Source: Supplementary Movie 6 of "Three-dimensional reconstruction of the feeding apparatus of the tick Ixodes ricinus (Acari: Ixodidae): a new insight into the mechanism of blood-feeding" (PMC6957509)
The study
The authors use X-ray tomography and serial-section scanning electron microscopy to build 3D models of the mouthparts of the hard tick Ixodes ricinus, and animate how they might work in blood-sucking and salivation. They also film the mouthparts of living ticks.

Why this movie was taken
To watch the mouthparts during artificially induced salivation. A partially fed female, removed from a rabbit after 7 days of feeding, has a glass microcapillary placed over her chelicerae (paired cutting mouthparts). Pilocarpine, a drug used to induce salivation, was applied to her back (methods: 5 µL of 5% in methanol). Filming was 30 min after application, with a colour camera on a stereo microscope; there is no fluorescent marker. The opening frame carries text and labels the chelicerae, saliva and microcapillary; the capillary is said to contain saliva. Magnification differs between the first and last frames. Frame interval and scale are not given; many frames are duplicates.

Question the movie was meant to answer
What, if anything, do the chelicerae and the capillary contents do after pilocarpine treatment?

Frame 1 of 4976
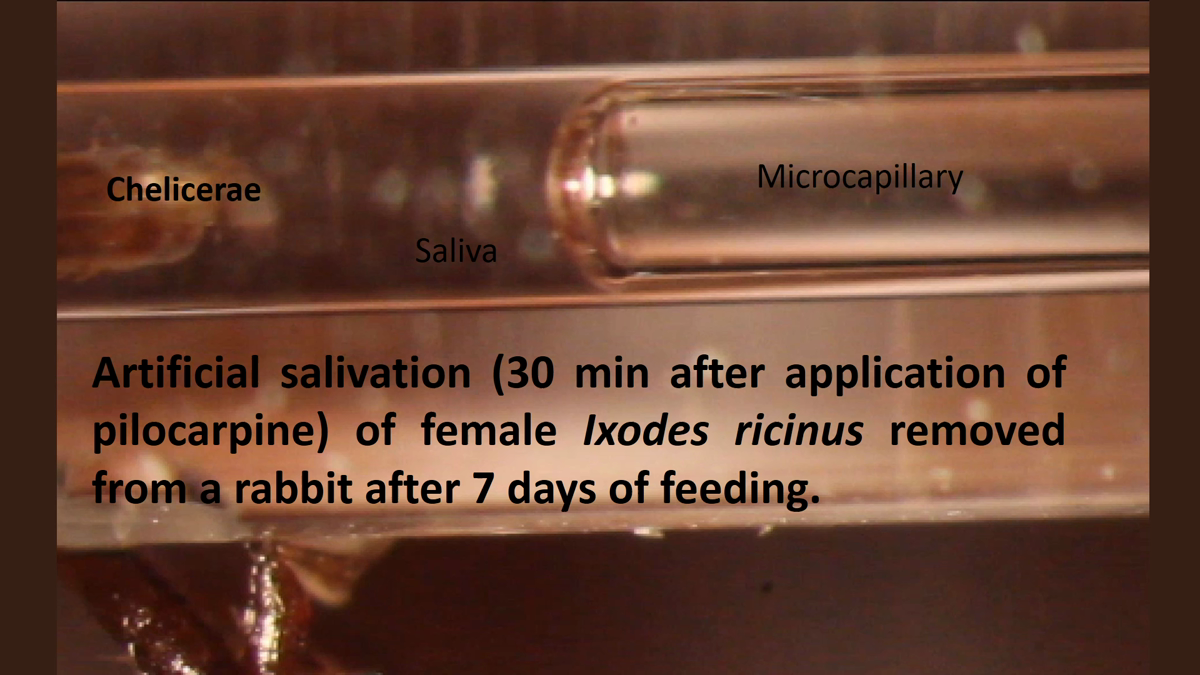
The tick is set up as a secreting system that empties into glass instead of skin. Her paired salivary glands are clusters of acini that, from other work on hard ticks, enlarge during feeding and return much of the blood meal's water and ions to the host, along with proteins that suppress clotting and immunity. Their ducts open into the salivarium, from which saliva passes forward into the canal between the chelicerae and the hypostome. The chelicerae are cutting shafts with toothed digits, retracted by muscles and probably pushed out by haemolymph pressure.

Pilocarpine, a muscarinic agonist, is thought to act mainly through the tick's nervous system, whose nerves and dopamine signalling then drive the acini. The experiment asks whether this drive also moves the chelicerae, and whether their movement accompanies saliva outflow.

Thirty minutes after treatment, the cheliceral tips sit inside the capillary, bathed in clear fluid labelled saliva. The fluid reaches a curved meniscus well ahead of them, with air beyond, so the glands have probably already secreted a sizeable volume. One frame cannot show whether secretion continues or the chelicerae are moving; meniscus advance would support continued outflow, although capillary wetting could also shift it.

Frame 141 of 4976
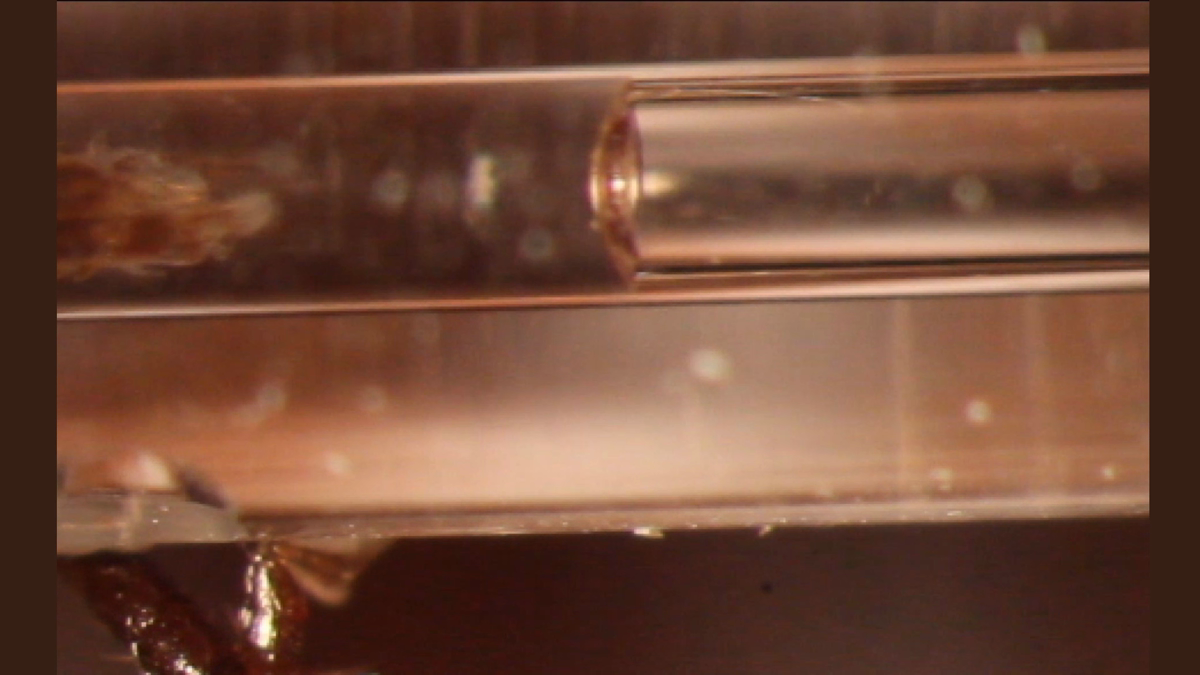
The tick is driving her chelicerae and gaining fluid in the capillary over the same interval. At least one shaft pushes well forward toward the meniscus, its tip narrowing to a point, then withdraws to about where it began. Haemolymph pressure probably drives the push and retractor muscles the return, as expected of shafts that in skin would cut and re-grip tissue.

The saliva front also advances. Its edge on the glass moves forward early, then stays nearly fixed while its centre keeps bulging toward the air, leaving a flatter meniscus. This favours fluid pushed from behind over capillary wetting, which would tend to pull the edge ahead and keep the concavity. A protruding chelicera displaces fluid too, but the front does not fall back when the shaft retracts, so the glands have probably added saliva. One stroke cannot show whether the chelicerae help pump it or simply respond to the same drug.

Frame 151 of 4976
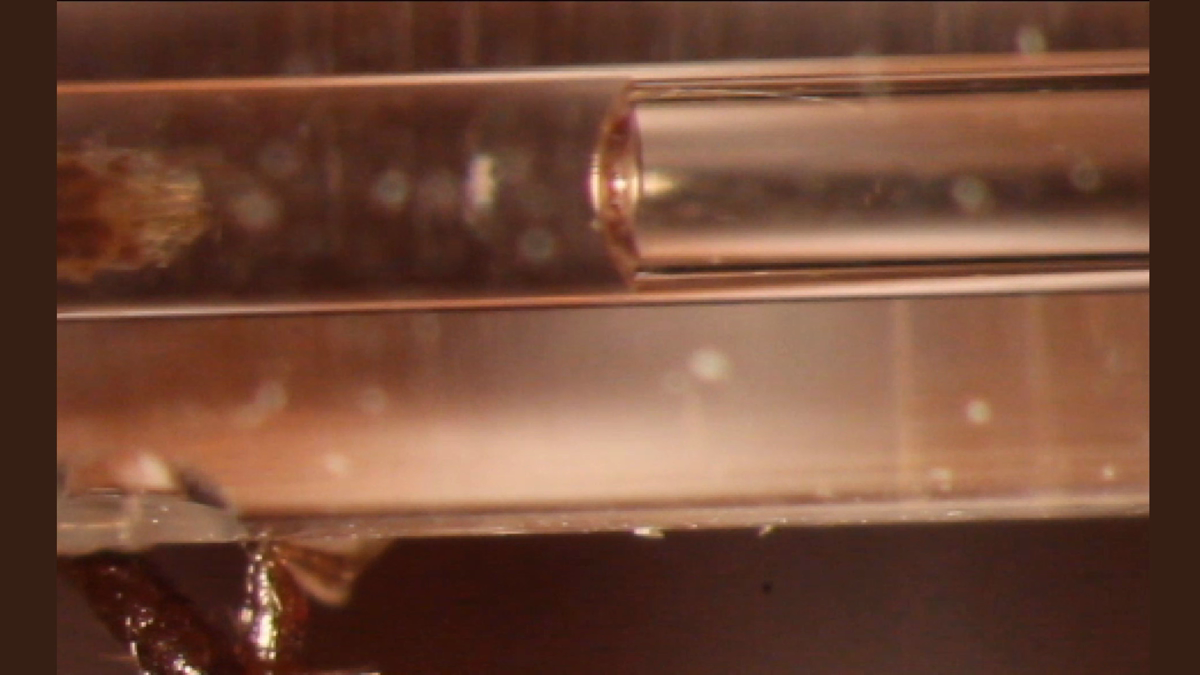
The tick pulls a cheliceral tip back while the saliva front holds still, so the mouthparts are moving faster than the fluid column. The slender end that reached ahead of the shafts has withdrawn, leaving a blunt, streaked front. The pale spot still ahead of it stays put and is probably on the glass; it overlapped the tip before, so the withdrawal is shorter than it first looks. Retractor muscles probably drive it. The streaks are probably rows of denticles on the hypostome, the toothed plate beneath the chelicerae, uncovered as the shafts slide back; in the same study's film of an unfed female, chelicerae withdrawing over the hypostome expose just such a toothed, blunt-ended surface.

The meniscus keeps its position and shape. That does not show that secretion has stopped: over so short an interval, outflow could be too small to see. Nor does it rule out pumping, because so slender a tip would displace little fluid in this wide bore. For the same reason, the front's failure to fall back after retraction is weaker evidence for added saliva than I suggested earlier.

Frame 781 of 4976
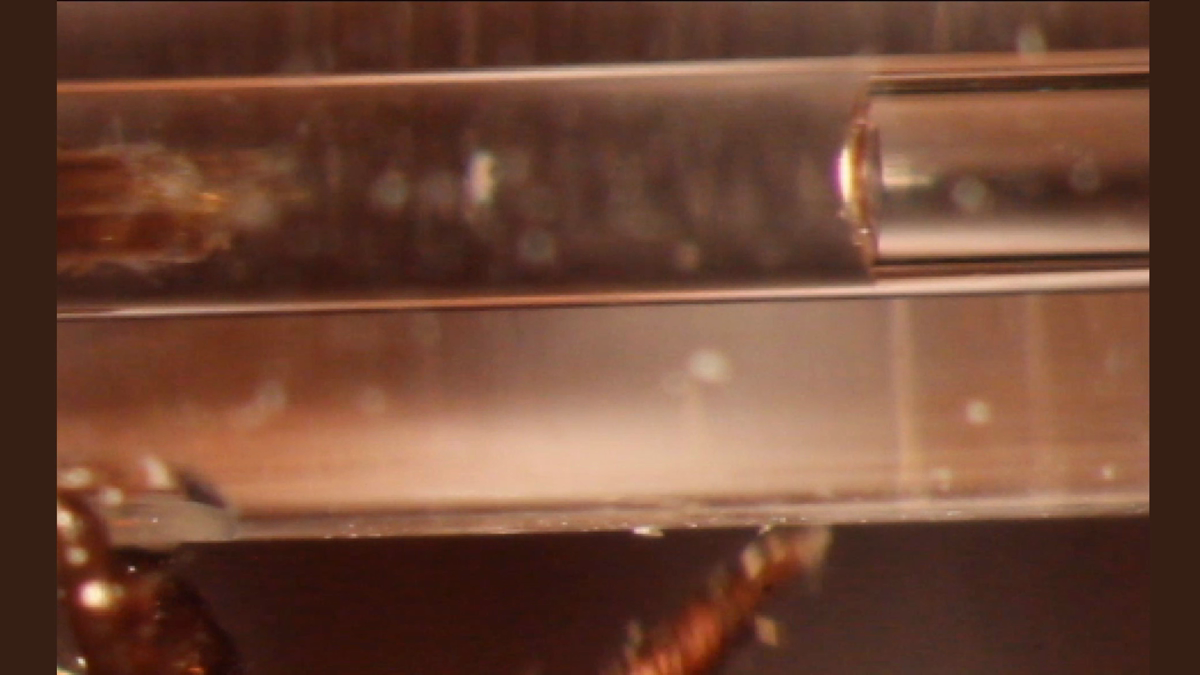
The tick strokes her two chelicerae repeatedly and largely independently while the glands add saliva in surges. One slender shaft after another slides forward past a blunter end and withdraws, about nine strokes in all, the largest reaching more than half a bore width. Some runs use the same side repeatedly, and twice the partner takes over as the first draws back, so the pair is neither synchronised nor strictly alternating. Between strokes both may lie withdrawn, uncovering a streaked front that is probably the hypostome. Late in the interval one tip bends sharply, probably as its movable toothed digits swing outward, the action that would rip and grip tissue in skin. Haemolymph pressure for extension and retractor and digit muscles for the rest are the likely drives.

The fluid front gains about 1.1 bore widths: almost nothing at first, then a fast spell, a near-stall, and a second fast spell. It shows no clear fall-back, and marks on the glass stay put. Net tip displacement is far too small to supply this volume, so the glands are adding saliva. Full strokes continue during the near-stall, which argues against each stroke pumping a pulse. The surges could reflect gland drive, release from the salivarium, or the front sticking briefly on the glass.

A leg also sweeps across the tube, so general motor excitation or struggling may contribute to the movement.

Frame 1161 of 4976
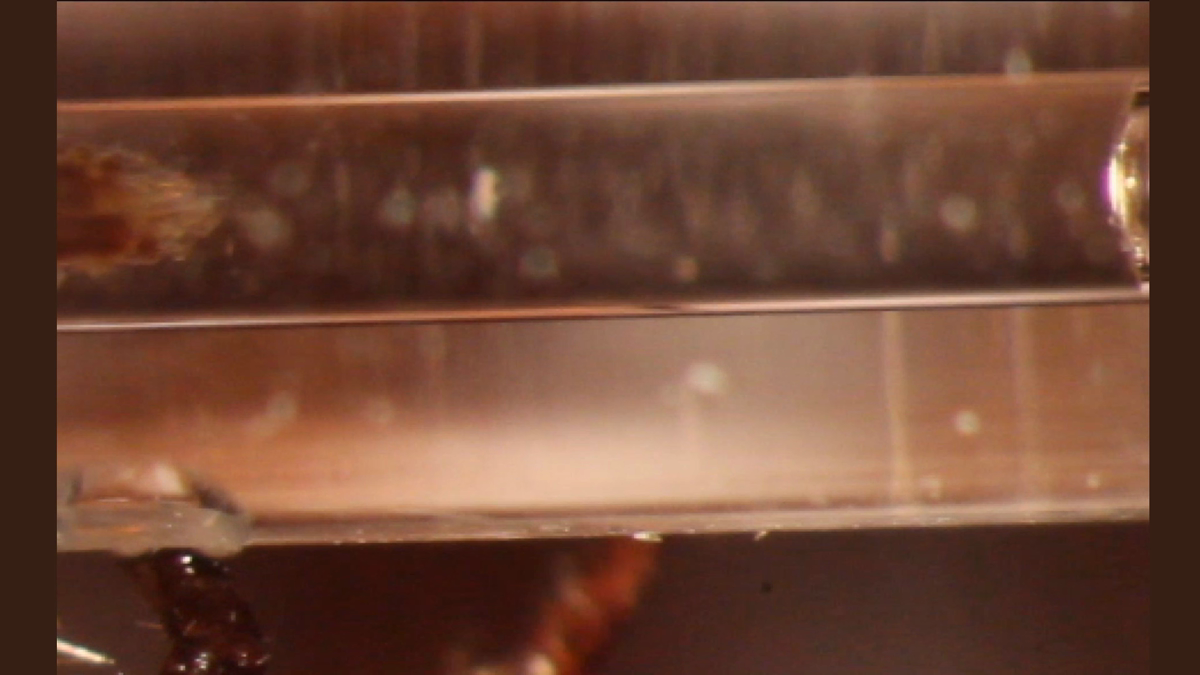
The tick's glands are now delivering saliva at a fairly steady rate, in contrast to the earlier surges. The fluid front gains about 1.3 bore widths with only brief slackening, never clearly falls back, and keeps its concave shape. That suggests sustained drive to the acini, and leaves little sign here of the front sticking on the glass. Fixed spots stay put as saliva passes them, so they lie on the glass and cannot trace flow.

Meanwhile the chelicerae make about six strokes, with now one shaft and now its partner leading. Tips slide out by up to roughly half a bore width and draw back, and midway one bends sharply before straightening and pushing again, probably as its digits swing outward. In skin, that combination of thrust and lateral hooking would cut and grip. The pair ends withdrawn, uncovering the streaked front that is probably the hypostome, so protrusion cannot account for the added volume. Saliva also runs fast while both chelicerae rest withdrawn, arguing against one pulse of fluid per stroke; movement might still help clear the canal. A leg also sweeps in and out, so pilocarpine may be exciting motor output and secretion in parallel.

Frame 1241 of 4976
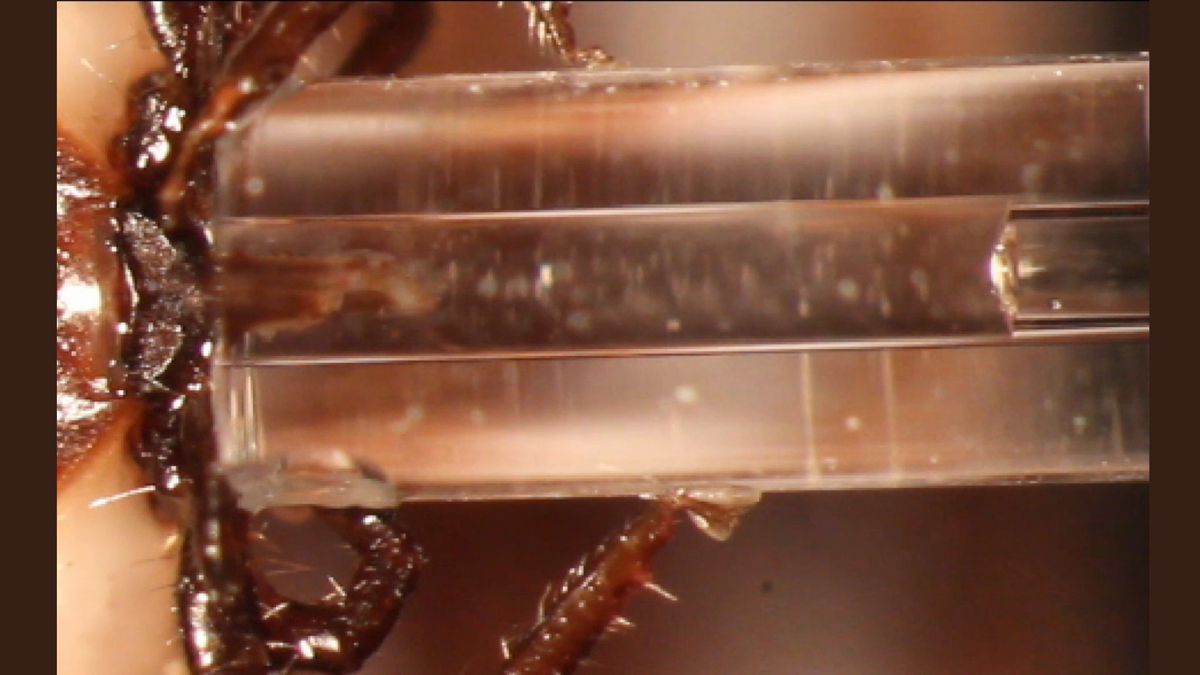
The tick keeps her mouthparts moving while saliva builds up slowly. Measured against marks on the glass, since magnification falls here, the cheliceral front pushes forward abruptly, partly withdraws, then extends a little again, ending nearly half a bore width ahead with a slender, bent tip. The saliva front gains only about a third of a bore width. The protruding part fills perhaps a quarter of the bore at most, so its displacement explains only some of that gain, and the glands have probably added the rest. The gain is too small to time against each movement.

A leg swings to the tube and plants its tarsus, its translucent end pad, probably the adhesive pulvillus, spreading on the glass. The leg then stays put while the chelicerae continue to shift, so their motion is not simply passive tugging by that leg. Independent cheliceral drive is likelier, though other legs or the body could contribute. The wider view shows her pale, stretched body wall, fitting a partially fed female.

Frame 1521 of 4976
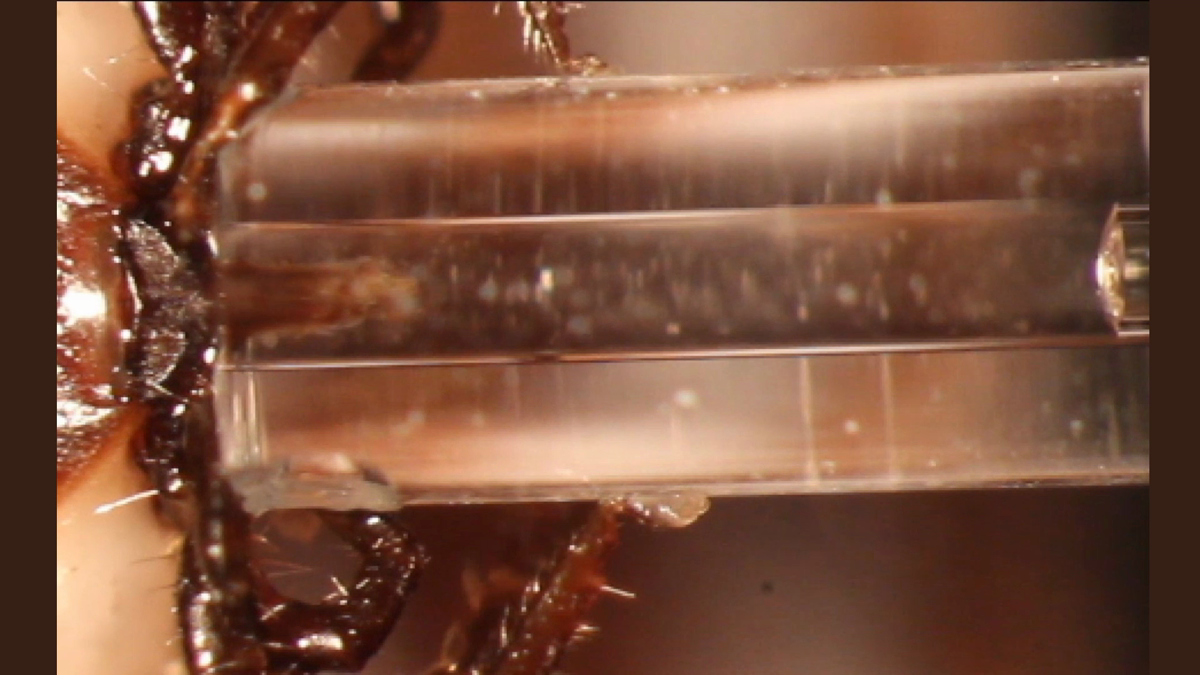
The glands keep adding saliva, but delivery slackens and then partly recovers. The fluid front gains about three-quarters of a bore width, fastest early, slowest just past the middle, and somewhat faster again near the end. This looks like fluctuating gland drive or release, although duplicated frames make rates approximate. My last note called the build-up slow, but for the short interval it covered, it was at least as fast as this.

The chelicerae stroke throughout, and the two sides can now be told apart. One shaft slides out and back, its partner then extends with a forked tip while the first lies withdrawn, both briefly reach forward together, and both pull back to expose the streaked front that is probably the hypostome. The first then makes another long stroke of about half a bore width and slowly withdraws, and it has pushed out again just before the end. The mouthpart base and body stay put at the tube mouth, and the planted tarsus shifts only slightly. Separate movement of the two shafts on a still base makes independent cheliceral drive likely, probably haemolymph pressure working against each side's own retractor muscles. Saliva advances through extension and withdrawal alike, so stroke-driven pumping looks less likely.

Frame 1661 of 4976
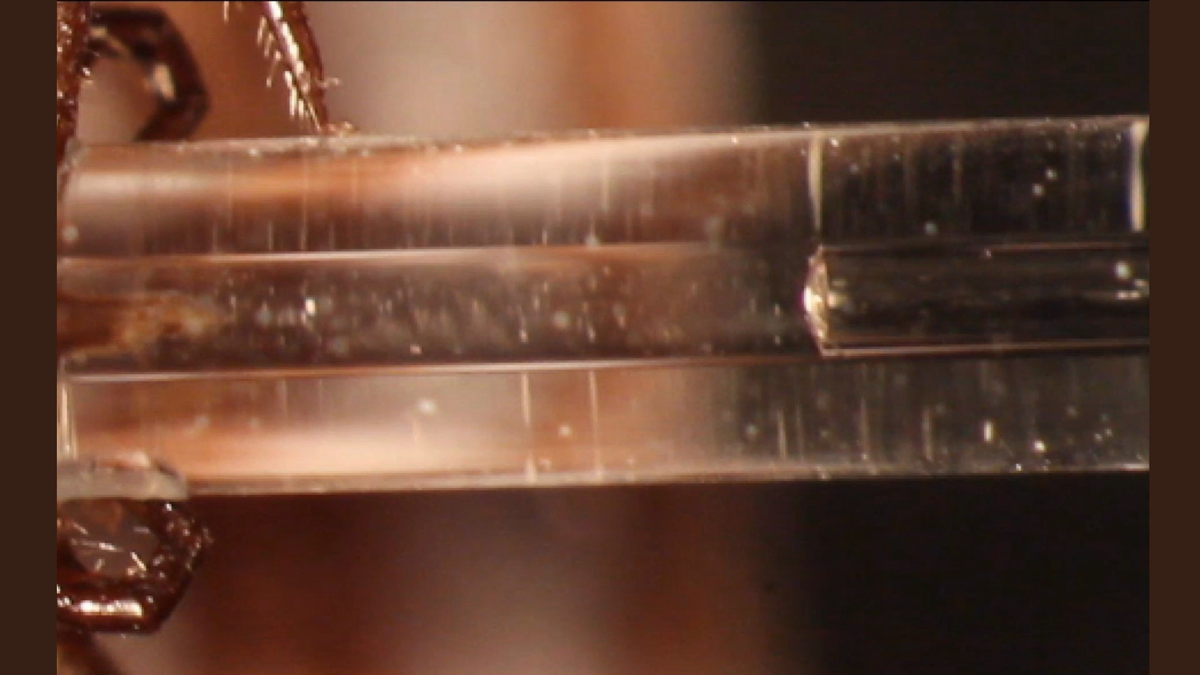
The glands keep delivering saliva at a modest, fairly even rate. Measured against marks on the glass, because magnification and view change, the fluid front gains a little over a third of a bore width in small steps without falling back. Allowing for the shorter interval, that roughly matches the previous average, so the late slackening looks more like fluctuation in gland drive than its steady decline.

The chelicerae make at least two forward pushes of about a quarter of a bore width, with a withdrawal between them and a partial one at the end. Their slender net extension displaces too little to account for the added saliva.

The leg planted on the glass releases and folds away, its translucent pad leaving with it, which supports a pulvillus rather than a deposit. The second push is seen after that release, so this leg's hold is not needed for cheliceral movement, though another tarsus still touches the tube.

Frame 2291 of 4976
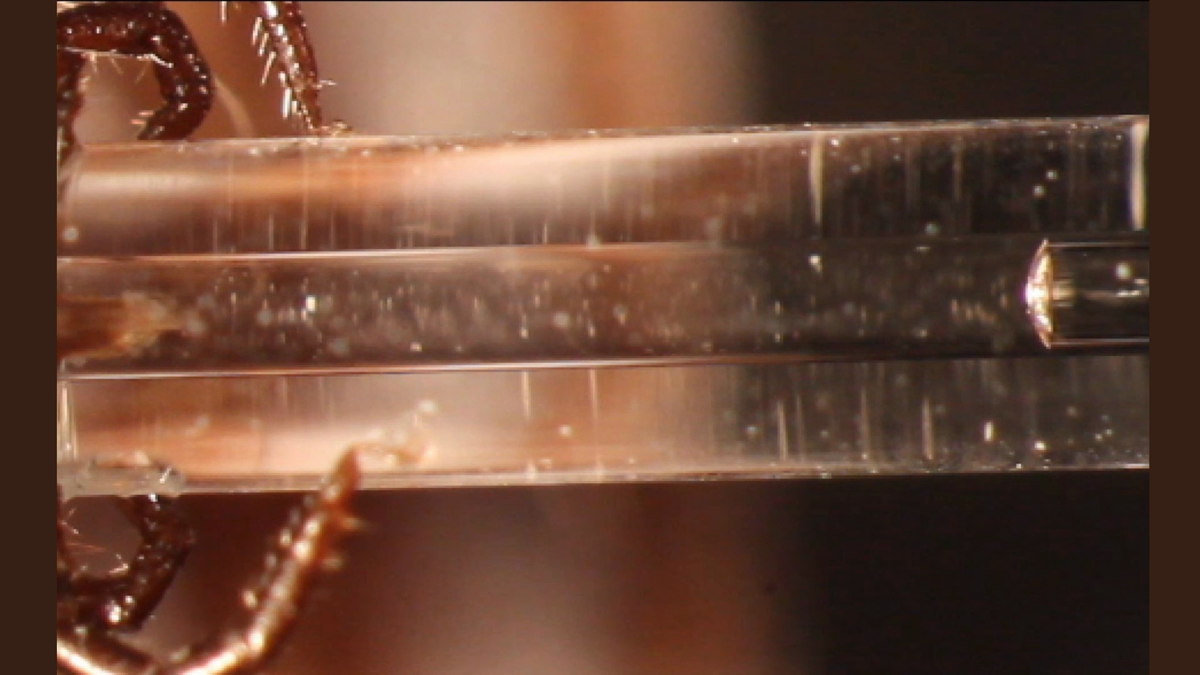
The glands keep secreting, but delivery comes in bursts and stalls. The saliva front gains a little under two bore widths against fixed marks on the glass. Nearly half comes in the first third of the interval, including one sharp burst; the front then stops almost completely for a while, resumes steadily and slows again at the end, without a clear fall-back. The mean rate is slightly above that of the previous interval, which supports fluctuating gland drive or release rather than steady exhaustion.

The chelicerae stroke repeatedly, at least eight times, sometimes one shaft and sometimes its partner, with a tip bending sharply once as its digits probably swing outward. Twice both lie withdrawn for a longer spell, and these two rests fall within the stall and the final slowing. The slender shafts vacate too little space to cause either slowdown, so a shared pause in nervous drive is possible, or suction opposing outflow while the chelicerae rest. Earlier, saliva ran fast while both were withdrawn, so this coincidence does not establish a rule.

A leg swings across the tube and then replants its tarsus, spreading its pale pad on the glass. The strokes continue while that tarsus holds, so they are not simply the pull of a moving leg.

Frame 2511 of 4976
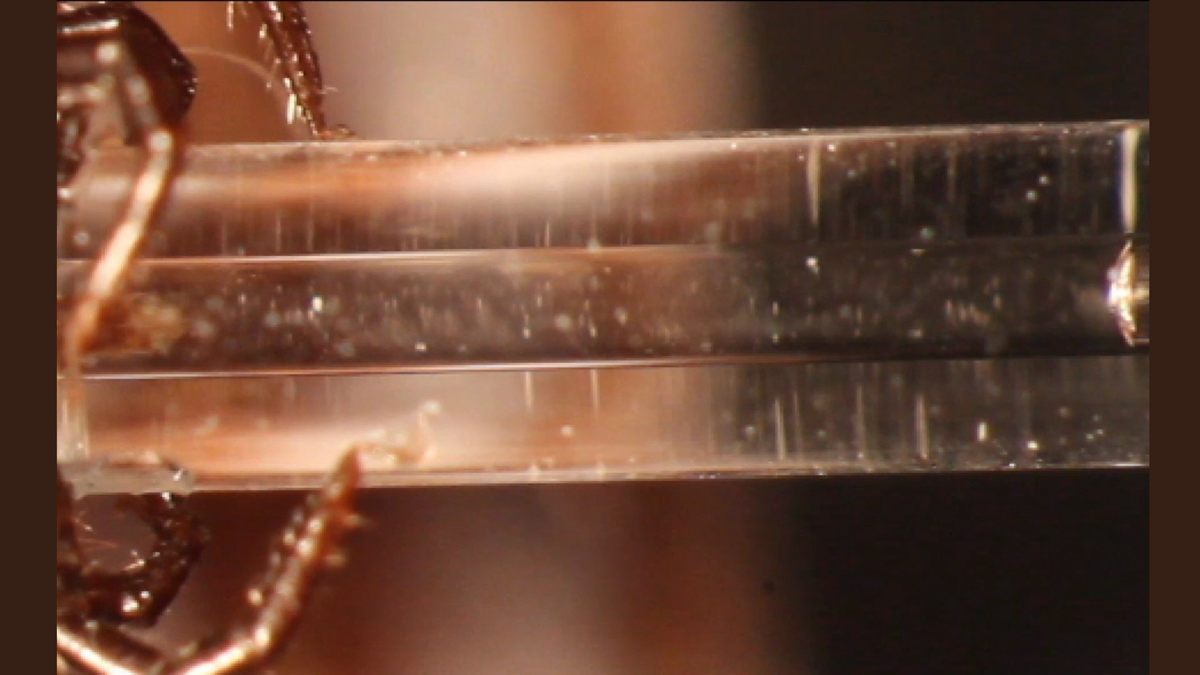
The glands keep secreting, with delivery fluctuating again. The saliva front gains roughly three-quarters of a bore width against marks on the glass and stays concave. It runs fast first, pauses around the middle, recovers once, then nearly stalls at the end. The average rate is close to that of the previous interval and above its slow phase, which fits a varying gland drive or duct release rather than exhaustion.

The chelicerae make about four forward strokes with withdrawals between them and end near where they started, so they contribute almost no net displacement. The first and longest uses one shaft while its partner stays back, and it overlaps the fastest flow; the later strokes come as flow pauses, recovers and stalls. Strokes therefore occur at any rate of outflow, further weakening the case that each pumps a pulse of saliva.

Free legs swing across the tube, briefly in mid-interval and more persistently late, one finally lying over the mouthparts and partly hiding them, while the planted tarsus holds. This could be general motor excitation by pilocarpine or an attempt to dislodge the glass. The last cheliceral movements are less certain behind the leg.

